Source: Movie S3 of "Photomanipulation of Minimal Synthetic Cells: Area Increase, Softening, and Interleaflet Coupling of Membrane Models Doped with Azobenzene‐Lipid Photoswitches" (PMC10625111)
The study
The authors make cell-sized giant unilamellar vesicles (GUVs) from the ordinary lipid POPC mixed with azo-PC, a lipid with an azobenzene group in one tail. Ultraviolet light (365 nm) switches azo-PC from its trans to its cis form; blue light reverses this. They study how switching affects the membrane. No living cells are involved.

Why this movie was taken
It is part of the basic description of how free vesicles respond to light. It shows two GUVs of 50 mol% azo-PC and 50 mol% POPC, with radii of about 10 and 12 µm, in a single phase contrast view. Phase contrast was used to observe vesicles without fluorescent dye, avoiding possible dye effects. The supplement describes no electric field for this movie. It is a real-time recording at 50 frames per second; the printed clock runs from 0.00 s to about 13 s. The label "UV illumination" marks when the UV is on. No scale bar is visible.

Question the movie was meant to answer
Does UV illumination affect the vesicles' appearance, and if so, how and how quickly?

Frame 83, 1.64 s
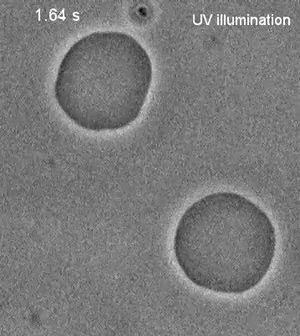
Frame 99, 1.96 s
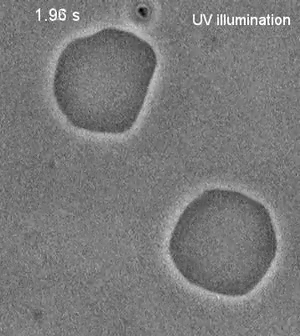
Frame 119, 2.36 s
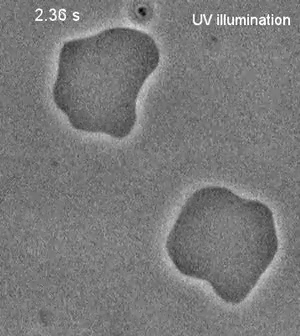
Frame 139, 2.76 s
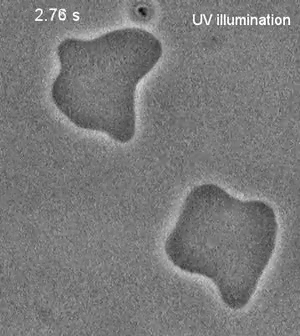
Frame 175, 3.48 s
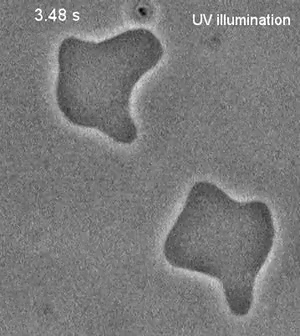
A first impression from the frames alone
Growing membrane buckles into several lobes, then coarsens into fewer, deeper folds. Seen: facets form within about 0.1 s of UV. By 2.36 s there are about five lobes in the lower vesicle and several in the upper, and by 3.5 s each has one or two dominant folds. The dents grow in place instead of flickering. Inference: this resembles a compression-driven instability in which membrane area grows faster than viscous flow can relax it. The first lobe number would be set by the rate of area gain, bending stiffness and viscosity, followed by coarsening. Vesicles wrinkle transiently in changing flows, but here the compression would come from within the membrane and could be tuned by light.

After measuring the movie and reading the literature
UV-grown membrane folds into a few fixed lobes
When UV light suddenly enlarges the membrane of these artificial vesicles, the outline folds within about half a second into several dents that deepen in place, and most merge or smooth out only seconds later.

UV light bends azo-PC, so each lipid takes up more room. All 3 free 50 % azo-PC vesicles tracked (two here, one in S2) then fold. The cause is inferred: UV intensity and viscosity are not varied in these movies, and tension, volume and 3D shape are not measured.

What is seen. In this movie projected area rises about 20 % within 0.6 s while the outlines stay nearly round. Mode 4 leaves the pre-UV noise at 0.16-0.20 s in all three; dents follow at 0.36-0.56 s and reach 4, 4 and 7-8. They stay in place: shapes at 1.0 and 1.9 s correlate at 0.92-0.98.

What failed. Coarsening by 3.48 s is not clear in any of the three. The mean mode does not drift; the lower vesicle keeps four dents until about 3 s after UV. The upper vesicle's convex peaks do fall from 6.5 to 3.0, but then rise to 4.8. Dents drop to two at about 3-4 s and vanish near 6.5 s: late relaxation rather than ever deeper folds.

Elsewhere, S1 lobes by eye, S4 (POPC) does nothing, and S6, held stretched by an AC field, shows 11 then 15 dents within two frames. Field, size and tension all differ in S6, so it does not isolate a cause.

Mechanism. A compression-driven instability is plausible: with assumed stiffness of 10-50 kT the measured 2.6/s corresponds to a fastest mode of 3-6. But mode 4 leads in only 2 of 3 vesicles (mode 3 leads in the upper), and fitted growth rates show no peak at mode 4; in the lower vesicle modes 3, 6 and 8 grow faster. Growth slows from the start instead of being cleanly exponential. Outward necked buds point to curvature preference or leaflet area difference as well, as found for other photoswitches. Shapes before UV correlate borderline with the final lobes, so frozen thermal fluctuations are not excluded.

Known already. The paper shows these shapes in Figs 1 and S1 and calls them shape transformations, budding and re-adsorption; it says response times are set by hydrodynamics. Nearest opened work is simulation of growth-driven wrinkling. What remains new is a measured time course in three vesicles: real folding, mistimed coarsening, and a new case of a known kind.

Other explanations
1. Spontaneous curvature or leaflet area difference as main driver (about 30 %; likely contributes to outward buds). For: outward necked buds in S2 and S6; precedents for other photoswitches. Against: lipid is nominally in both leaflets, and buds vanish with UV still on. Leaflet asymmetry not measured.
2. Slow passage through equilibrium multi-lobed shapes (about 10 %). For: dents last 1-3 s. Against: they round up without any light change. Not tested by shape calculation.
3. Frozen-in thermal fluctuations, compatible with the best reading and not excluded. Correlation of pre-UV profile with the +1 s shape against the 95 % rotation null: upper 0.78 v 0.71 (-0.08 s), 0.77 v 0.77 (-0.4 s), but 0.65 v 0.72 (-0.2 s); lower 0.52 v 0.44 (-0.2 s), 0.47 v 0.46 (-0.4 s), but 0.45 v 0.47 (-0.08 s); S2 0.52 v 0.52 (-0.08 s), 0.24 v 0.46 (-0.2 s). Borderline in 3 of 3, several times tried, so part of the reader's refutation test remains open.
4. Artefact, drift or heating (<3 %): different shapes in two vesicles under steady background; POPC flat.

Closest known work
Nearest: PMC11998854 (opened by passages), theory and simulation: rapid membrane uptake gives negative effective tension and wrinkles at a characteristic mode that rises with driving; cites experiments on driven quasi-spherical vesicles (its ref. 35, not opened). Same: folding driven by membrane growth. Differs: simulated vesicles with an elastic-shell description; no light. Left as new here: only the measured time course of light-driven lobes in 3 vesicles.
PMC6096984 (opened by passages): F-azo GUVs under UV gain area and spontaneous curvature, go prolate, then one out-bud. Differs: water-soluble switch, no multi-lobe stage in passages read.
PMC9780837 (opened by passages): another azo amphiphile; prolate, pearling, budding, explained by area-difference elasticity. No lobe-number analysis in passages read.
PMC9536078 (abstract only): azo-PC doped GUVs change shape with light.
Vesicle wrinkling in flow: recalled lead, no open paper found.

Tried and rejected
A first polar tracker cut off the lower finger after frame 155 and gave false area and perimeter; replaced. Spectral coarsening before +2 s: not found. Growth-rate peak at mode 4: not found. Pre-UV shape as template: borderline. S6 tracking missed some buds; counts after frame 104 not used, and its growth estimate of about 6/s rests on two frames. S2 mode values after necked buds form are unreliable.

